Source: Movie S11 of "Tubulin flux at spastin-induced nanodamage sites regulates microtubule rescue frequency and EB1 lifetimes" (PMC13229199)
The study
The authors rebuild microtubule dynamics from purified proteins on glass and film them by TIRF microscopy. Spastin is an ATPase already known to pull tubulin out of microtubules and cut them. They ask how soluble tubulin and ATP hydrolysis influence what microtubules do in its presence.

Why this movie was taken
It is the lower-tubulin condition of a pair (7 µM here, 12 µM in the companion movie). No cells are present. Dynamic microtubules (magenta) are imaged with 20 nM spastin, 7 µM tubulin, 1 mM ATP and 50 nM EB1-GFP (cyan). EB1 is an end-binding protein that recognises GTP or GDP-Pi tubulin, normally enriched at growing ends. Spastin itself is not labelled. Single panel; scale bar 5 µm. A clock in seconds is printed in the last frame (50.0 s) but not in the first; whether the opening frame precedes spastin addition is not stated. Coloured arrowheads were added by the authors and are not signal.

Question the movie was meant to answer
How do the microtubules and their ends behave over time in this condition, and where is EB1 seen?

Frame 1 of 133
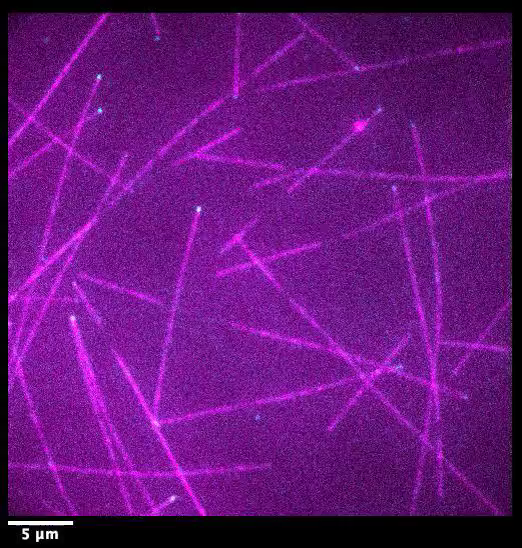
This is a minimal microtubule system: purified αβ-tubulin polymerising on glass, with EB1-GFP reporting the state of the ends and unlabelled spastin seen only through its effects. Tubulin adds to an end carrying GTP, then hydrolyses it and releases phosphate. A growing end therefore keeps a short GTP/GDP-Pi cap, which EB1 binds, over an older GDP lattice that it binds weakly. Losing the cap normally leads to catastrophe and rapid shortening. Spastin uses ATP to pull tubulin out of the wall. The resulting damage can end in a cut, or soluble tubulin can refill it, so 7 µM tubulin tests how well addition keeps up with removal. Fresh GTP-tubulin at a repair site or a new end could in principle recruit EB1 too.

At this moment the network is mostly long microtubules, many over 10 µm and crossing one another, so extensive severing is not evident. EB1 sits as compact spots at single tips of several filaments and is sparse along their shafts, which fits capped, growing plus ends. Other ends lack clear EB1 and may be minus ends, or paused or shrinking plus ends. Two nearly collinear pieces are separated by a gap, but one frame cannot tell a cut from two separate filaments. Whether spastin is already acting is also unclear.

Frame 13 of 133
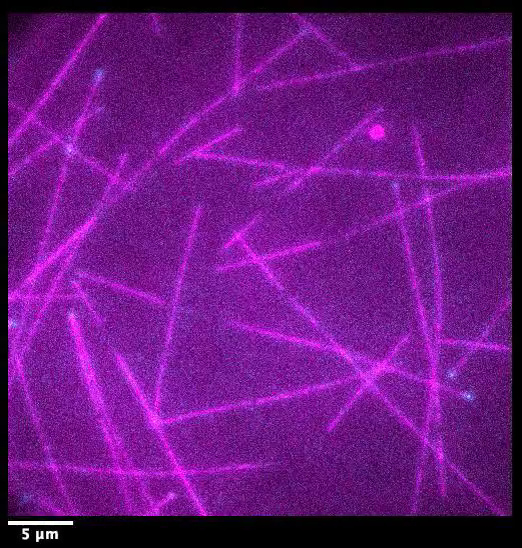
The network holds steady over this interval, so spastin has not yet produced a recognisable cut or widespread shortening; it may not have reached these microtubules yet. The long filaments keep their lengths to within a fraction of a micron. The near-collinear pair shows no clear rejoining, because its narrower-looking gap now coincides with softer focus.

The ends are more changeable than the shafts. EB1 fades from one bright tip in the middle of the field before focus softens, yet that tip does not retreat. It rises and falls at a tip farther right and is prominent at two neighbouring ends beyond it. EB1 is known to exchange within about a second, so this flicker probably combines turnover with fluctuations in cap size, and losing a spot need not mean catastrophe. One EB1-tipped filament near the top appears to extend slightly, consistent with modest plus-end growth.

A new EB1 spot lies at a filament crossing, but it could be a passing tip as easily as repaired lattice.

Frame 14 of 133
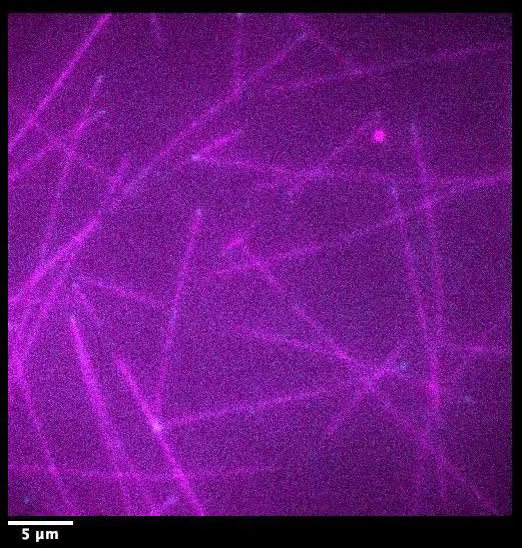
The microtubule network probably has not depolymerised here, although nearly every filament turns fainter and less sharp in one step. The array also moves together by roughly 0.3 µm and stays recognisable, so focus or illumination changed, perhaps because solution (possibly spastin) was added. Faintness is therefore not evidence of tubulin loss.

One shaft deserves following: the long diagonal microtubule in the middle, continuous a frame ago, now shows a gap of about 1.5 µm with filament on both sides. A spastin cut could produce this, but so could part of the shaft lifting away from the glass, and the blur prevents a choice.

EB1 weakens sharply at the two bright tips on the right, while a diffuse spot appears nearer the filament crossing, close to the shaft that carried one of them. This could be EB1 on newly exposed or refilled GTP-tubulin, or just transient binding. The earlier EB1 spot at the upper-left crossing is no longer distinct, which weakens the case for stable lattice repair there.

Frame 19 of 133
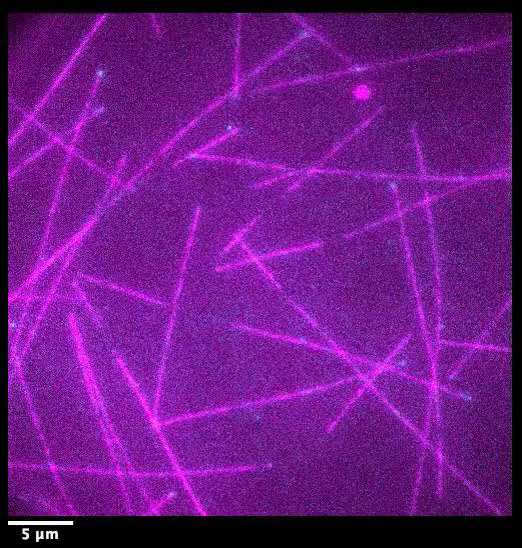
The microtubules have come through the blurred interval essentially intact, so spastin has still produced no convincing cut or net disassembly. The long diagonal filament in the middle is continuous again across its apparent 1.5 µm gap. My suggestion that spastin might have cut it was therefore probably wrong: the shaft more likely left focus, since a refilled cut is unlikely to return just as every other filament sharpens. The gap of about 2 µm in the near-collinear pair remains open, with both facing ends roughly stationary.

EB1 is again visible at several tips, including the two at upper left and those on the right, so these ends probably still carry GTP/GDP-Pi tubulin. It brightens and fades between frames while the tips barely move, as expected from rapid exchange and a fluctuating cap. The diffuse EB1 spot near the right-hand crossing persists, but it lies close to the projected end of a filament arriving from the lower left. It may therefore mark that tip rather than a lattice repair.

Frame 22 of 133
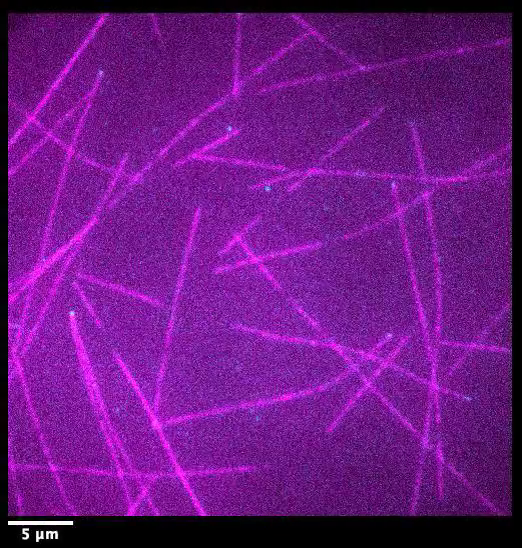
The microtubules mostly show thermal motion here: they are stiff rods held to the glass along part of their length, so free ends swing. The filament arriving from the lower left at the right-hand crossing bends, and its tip sweeps roughly 2 µm upward with EB1 still on it. This supports reading that diffuse spot as a capped tip rather than lattice repair. Filaments near the right edge and at upper left also swing, so their altered paths need not reflect growth or loss.

EB1 returns to the upper end of the thick filament at lower left, a tip it also held in the opening frames, and stays for three frames without clear extension. This end therefore probably keeps a fluctuating GTP/GDP-Pi cap rather than gaining one now. The bottom horizontal filament instead loses tip EB1 and appears about 1 µm shorter, possibly an early catastrophe or a tip leaving focus.

The long upper horizontal shaft shows a step near a crossing, where a brighter stretch meets a dimmer one. The same step is present in the opening frame, so it is probably two filaments meeting or overlapping rather than a fresh break, and no EB1 marks it.

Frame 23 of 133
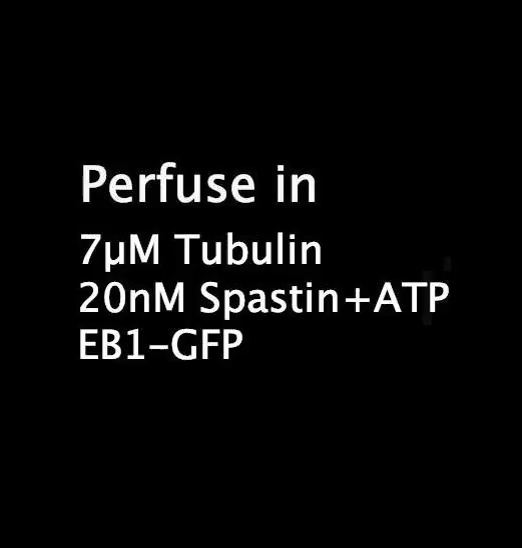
The reaction mix changes here: an inserted title announces perfusion of 7 µM tubulin, 20 nM spastin with ATP, and EB1-GFP, and no microtubules are visible on it. The preceding frames therefore most likely show the array before spastin, so the gap in the near-collinear pair and the apparent breaks during blur should not be credited to the enzyme. The blur at frame 14 was probably not its arrival either.

What came before now serves as a baseline of mostly stable, long, swinging filaments with flickering EB1 at some tips. EB1 was already present then, but the earlier tubulin concentration is not given. Exchange may therefore alter the soluble tubulin pool as well as add the enzyme, so later end shrinkage alone would not prove spastin activity. New breaks within previously continuous shafts would be stronger evidence, especially if the pieces then separate or shorten.

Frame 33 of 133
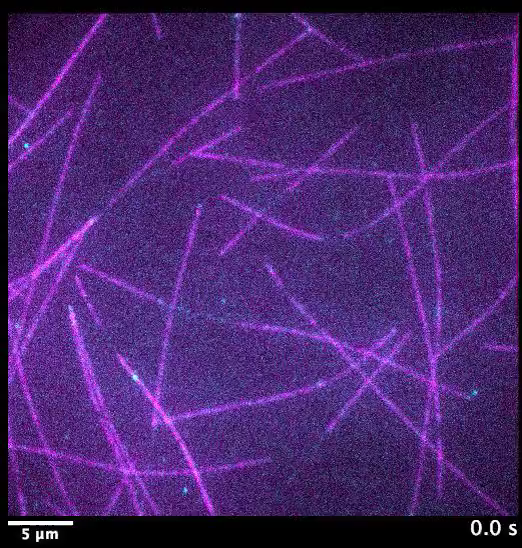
The microtubules enter the spastin phase as long filaments, many still over 10 µm, and the total filament length matches that before perfusion, so exchange has not caused wholesale disassembly. The clock reads 0.0 s, making this the starting point for judging cutting, although the enzyme may have arrived slightly earlier or later. The near-collinear central pair has swung into a shallow curve, and its old gap, about 1.5 µm wide, is still there before any visible cutting.

EB1 is sparse: a compact spot marks a tip at lower right, and weaker signal caps the thick filament at lower left and an upright filament near the centre. These few ends probably retain GTP/GDP-Pi tubulin. The EB1 background is higher than before the title, so brightness cannot be compared across it and small caps could be hidden.

The brightest EB1 spot instead lies about 2 µm below the upper end of a neighbouring lower-left filament. It could mark refilled lattice damage or the tip of an overlapping microtubule, so persistence matters. Faint EB1 also lines a dim stretch between two diagonal segments, which might be newly grown or partly lifted lattice. Neither site yet demonstrates spastin cutting.

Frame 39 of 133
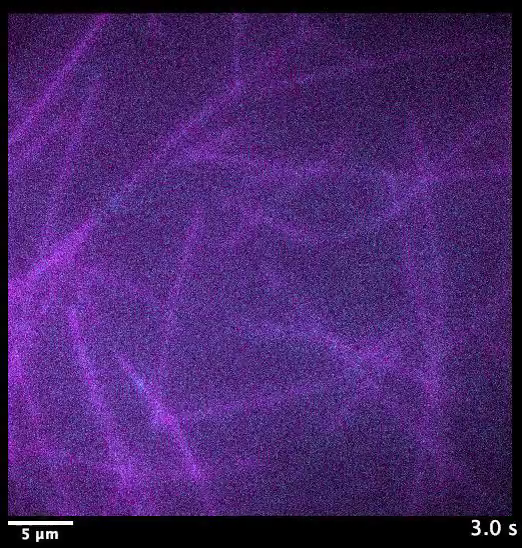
Spastin has not produced a clear break in these first 3 s: the long microtubules keep their paths and ends until about 2.0 s, then blur together by 3.0 s. Such array-wide fading points to lost focus, possibly as solution settles after perfusion, rather than disassembly. The filament lost from the right margin sits where the field is trimmed, so it is not a depolymerised microtubule.

EB1 shows where GTP/GDP-Pi tubulin may lie. At the upper end of a steep filament meeting the long horizontal shaft, EB1 is bright at 0.5 to 1.0 s, weakens, and returns at 2.5 s while the tip stays put, so binding and release explain it better than growth or catastrophe. The bright lower-left shaft spot does not hold its place: it slides about 0.8 µm along the shaft by 2.5 s before the blur. That is far faster than a plus end normally grows, and a refilled patch should not move, so a mobile EB1 cluster or a short EB1-bearing piece sliding along the shaft is the more likely reading.

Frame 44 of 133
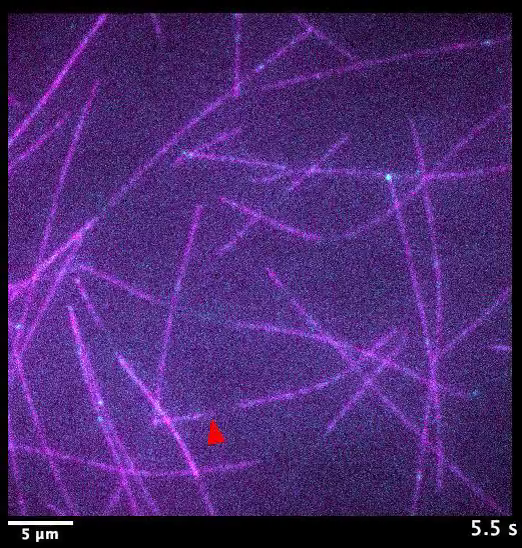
Spastin has probably made its first convincing cut here. The long, shallow filament in the lower half, joining the thick lower-left filament to the crossings farther right, runs through at 2.0 s, apart from a weak spot. As focus returns at 4.5 to 5.0 s it already seems to have lost about 1 µm at that spot. By 5.5 s the gap is roughly 2 µm wide at the authors' arrowhead, with both pieces on their original line. The break therefore probably opened during the blur and is widening from its two new ends, at a pace that the cut followed by ordinary end loss could explain. Neither new end shows clear EB1, so there is no sign yet of GTP-tubulin refilling.

Elsewhere the network returns intact from the blur. The steep filament's upper tip holds bright EB1, while EB1 on the thick lower-left filament's tip falls by about half between 5.0 and 5.5 s without the tip retreating. EB1 has gone from the earlier lower-left shaft site, which fits a mobile spot rather than lasting repair; spots now on the neighbouring shaft could mark repair or an overlapping tip.

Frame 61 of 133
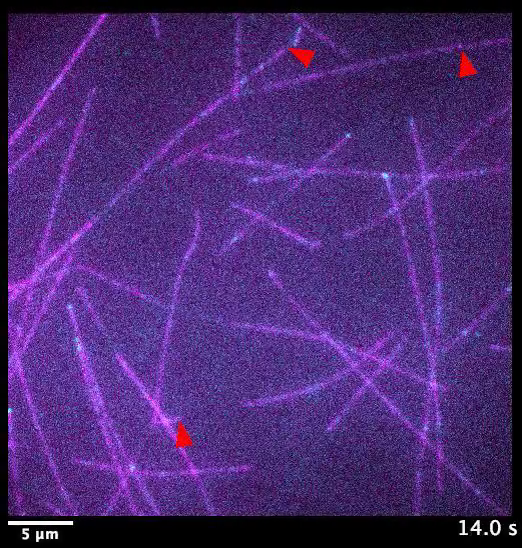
Spastin's first cut holds, and the two ends it made behave differently. The stub shrinks by about 2.3 µm toward its crossing in stages: about 1 µm by 8.0 s, a pause to about 11.5 s, then roughly 0.5 µm/s. The facing end loses only about 0.4 µm. In other severing assays uncapped plus ends shrink and minus ends persist, so this is probably that polarity; no EB1 cap or refilling is seen on the stub.

End loss also appears elsewhere. The bottom horizontal filament loses about 3 µm from its left side in one step between 8.0 and 8.5 s, too fast for shortening, so that piece was probably severed or lifted away. Its new end then retreats about 0.9 µm by 10.0 s, an ordinary depolymerisation speed. The gap between the two curved central pieces is the old one, not a new cut, but the left piece's outer end begins to shorten after about 11.5 s.

Near the top, a filament kinks at an arrowhead, and EB1 lines its distal segment. Spastin may have softened the lattice there, with EB1 binding GTP-tubulin, but attachment and flow could also bend it. The upper-right marked shaft remains continuous, though it has begun to dim.

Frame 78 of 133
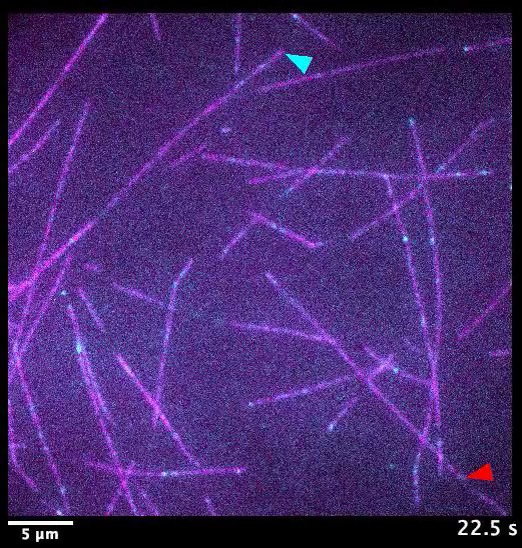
Spastin now breaks many microtubules within seconds, and cutting is outpacing repair. The marked upper-right shaft fades locally and is open by about 16 s. Its left end then retreats about 1 µm at 0.2 µm/s and stops near 21 s. The kinked filament near the top loses its distal segment, which strengthens the softened-lattice reading. The long diagonal dims at its marked lower-right site from about 19 s and has parted there by 22 s. Gaps also divide a right-hand filament at its crossing with an upright neighbour by 21.0 s, and the shallow lower-half filament, leaving short pieces.

The new ends differ. The first cut's stub is used up, reaching its crossing by about 15 s. The upright central filament loses about 1 µm from its upper end, bends, then sheds a piece at the bend at 16.0 s that is gone by 17.0 s. EB1 appears at and below the new tip by 17.5 s and the tip then holds, as expected if GTP-tubulin stops the loss. The top filament's cut end stays in place.

EB1 weakens at the steep filament's upper tip without that tip retreating, yet spots hold position on both upright shafts, one from 19.5 to 22.5 s. That persistence suggests GTP-tubulin refilling spastin-made damage, though unlabelled spastin prevents proof. EB1 also marks the right-hand edge of the upper-right gap, without visible regrowth.

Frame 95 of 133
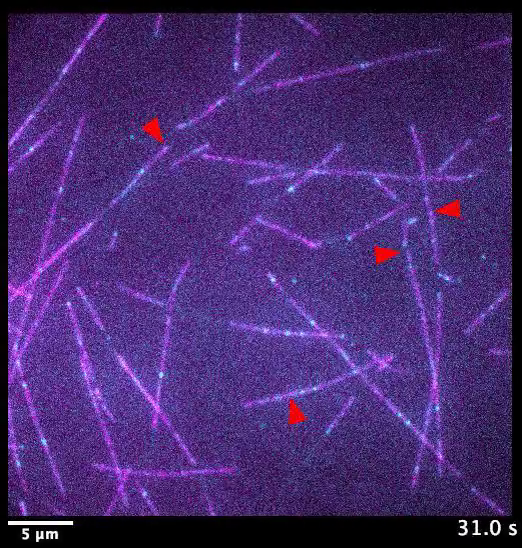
Spastin keeps fragmenting the array, and EB1 now dots many shafts as well as tips, with mean shaft signal about 40% above its level at 0.0 s. The long upper-left diagonal is whole at 26.5 s and has a gap of about 1.7 µm at 27.0 s. The gap stays about that wide to 31.0 s with little end shrinkage, so cutting here is not followed by rapid unravelling.

The two right-hand upright shafts show bending before separation. On one, EB1 sits at a shaft site until 24.0 s, then brightens at a site about 0.7 µm below, where the authors' arrowhead had pointed, and holds there from 25.0 to 29.5 s. The shaft folds not there but at a crossing roughly 3 µm above by 27.5 s, and parts at the fold by about 30 s. Its neighbour curves at 29.5 s and is broken by 31.0 s, with EB1 on a small displaced fragment. Tubulin loss probably makes the wall flexible before it fails, although thermal motion or flow could help bend it.

The EB1-marked stretch outlasting a nearby site fits refilling with GTP-tubulin that delays failure, but does not prove it. Along the lower central shafts EB1 spots have multiplied, suggesting damage and partial repair proceed together, with severing still winning.

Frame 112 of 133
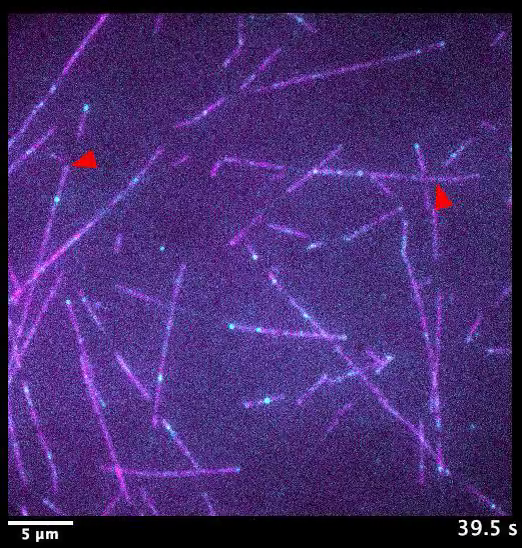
Spastin-damaged microtubules soften before they fail, and the lower central filament shows the sequence most clearly. It is straight at 31.0 s, bends at the marked point around 35.0 s and is open there by 38.0 s. A wall thinned by tubulin loss probably acts as a hinge until its last protofilaments give way. Bending is not always quickly fatal: the left-hand upright shaft keeps its kink, with EB1 around it, through 39.5 s, perhaps because refilling holds it together.

Cutting continues elsewhere. The steep upper-left filament parts by 36.5 s, and the diagonal at lower left now has a gap of about 2 µm. Yet the older upper-left gap has widened only slightly, so fragmentation still outpaces end shrinkage.

EB1 marks many fragment ends and a bright patch on the left piece of the lower central filament. On the nearby near-horizontal filament it brightens at the right end, then the left, without clear elongation. GTP-tubulin may therefore be present at either end, although EB1 binding to damaged lattice could contribute.

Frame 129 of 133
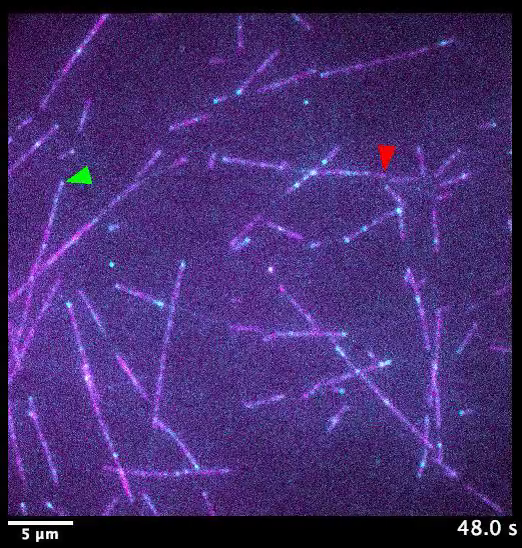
Spastin keeps turning damaged stretches into full cuts, and bending often comes first. The long filament at the top is still joined at its marked site at 42.5 s but has a small gap by 48.0 s, with EB1 on the right piece's new end. The long right-hand horizontal filament parts at its crossing by 41.5 s; the short piece swings out of line with bright EB1 on it, and the remaining end breaks again at 47.5 s. The steep upper-left filament stays divided. A short bent, EB1-tipped stretch at its lower part's new end comes loose around 42 s, and that end recedes by roughly 1 µm, while the far fragment persists.

The kinked upright shaft flexes sharply at 41.0 s, straightens with EB1 at the weak point, then separates at 45.0 s, with EB1 near the facing ends. If EB1 marks GTP-tubulin refilling there, repair only delayed failure, though EB1 might also bind exposed damaged lattice.

The gap at that shaft reaches about 2 µm, partly through displacement of the pieces. Most other fragments persist rather than unravel, so severing still outpaces end loss, without obvious regrowth.

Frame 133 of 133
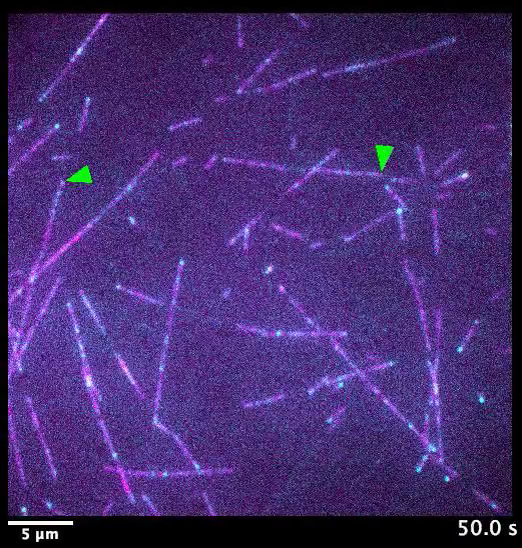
Spastin is still cutting weakened microtubules when the movie ends, at 50.0 s. The marked right-hand, near-horizontal filament is already parted at 48.0 s, its right piece out of line, and EB1 sits at the left piece's new end at 49.0 s. The pieces nearly realign by 50.0 s, so the gap stays under about 1 µm and neither end unravels. The sharply bent central fragment also separates at its bend, again suggesting that a wall thinned by tubulin loss yields there.

EB1 holds its place on the thick lower-left shaft, which remains whole, as expected if GTP-tubulin refills damage there. At the right end of the lower central horizontal filament, EB1 dims by 50.0 s without retreat. That filament's two offset pieces come back into line, but overlap could mimic annealing.

At 7 µM tubulin, severing outruns repair: since 0.0 s the number of separate pieces has risen several-fold while total filament length has fallen by about a quarter. Most fragments persist, but slow loss from ends accompanies the cutting, with no clear regrowth. Mean EB1 along the filaments has nearly doubled. Without an enzyme-free control here, EB1-marked repair remains an inference.

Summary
In this reconstituted system, tubulin addition at ends and at wall damage competes with spastin, which uses ATP to pull tubulin out of the wall. Before perfusion, the microtubules are long and mostly stable, with flickering EB1 at some tips. At 0.0 s of the spastin phase they are still long, and EB1 is sparse. Lost focus hides most of 3–5 s. The first convincing cut emerges from it: about 1 µm wide at 4.5–5.0 s, 2 µm at 5.5 s and nearly 5 µm by 14 s, as its stub shrinks. Breaks multiply from about 15 s, and by 31.0 s EB1 dots many shafts as well as tips. Several filaments bend before parting, probably because tubulin loss leaves a flexible wall. One bends near 35 s and is open by 38 s. By 50.0 s many long filaments have become fragments, and total filament length has fallen by about a quarter. Severing outruns repair, and slow or stalled loss from ends adds to it.

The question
The microtubules fragment progressively. Many new ends barely move. Others shorten and then stop: the upper-right cut end loses about 1 µm at 0.2 µm/s from 16 to 21 s, and the central upright loses about 3 µm, then holds with EB1 at its tip. The first stub pauses, resumes at about 0.5 µm/s and is used up by 15 s. The authors' arrowheads seem to sort sites into shrinking, paused and rescued, as in the companion movie's legend, but clear regrowth is not seen here. EB1 starts sparse and mainly at tips (frames 1 and 33), then spreads to shafts, bends and some cut ends (frames 95–133), often without elongation; its mean signal along filaments nearly doubles from 0 to 50 s. In the 12 µM movie microtubules are also cut, but total filament length rises by about half, so more tubulin shifts the balance toward regrowth. Polarity is unmarked and swinging ends mimic length change. The movie does not establish that EB1 marks repair, or ATP's role, which needs no-spastin and no-ATP controls.

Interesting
1. Shafts bend sharply before parting (27–30 s, 35–38 s, 41–45 s). Spastin may thin the wall into a hinge; I am fairly confident of the sequence, less of the cause, since flow and thermal motion also bend filaments. Measuring local tubulin intensity and bending fluctuations, with and without ATP, would test this.

2. EB1 stays at one shaft site from 25.0 to about 29.5 s, although individual molecules normally exchange quickly. The site may hold refilled GTP-tubulin, with moderate confidence; exposed damaged lattice, an overlapping tip or a changed EB1 supply could look similar. Not every shaft spot is fixed: a bright early one slides 0.8 µm in 2.5 s. Adding differently labelled tubulin alongside EB1, with no-spastin and no-ATP controls, would separate these.

3. Many cut ends persist or stall without clear EB1, although uncapped plus ends usually shorten. Spastin may slow shrinkage, or many may be minus ends or surface-held. Confidence is high for persistence, low for mechanism. Polarity-marked microtubules cut by laser, with and without spastin, under varied surface attachment would test it.

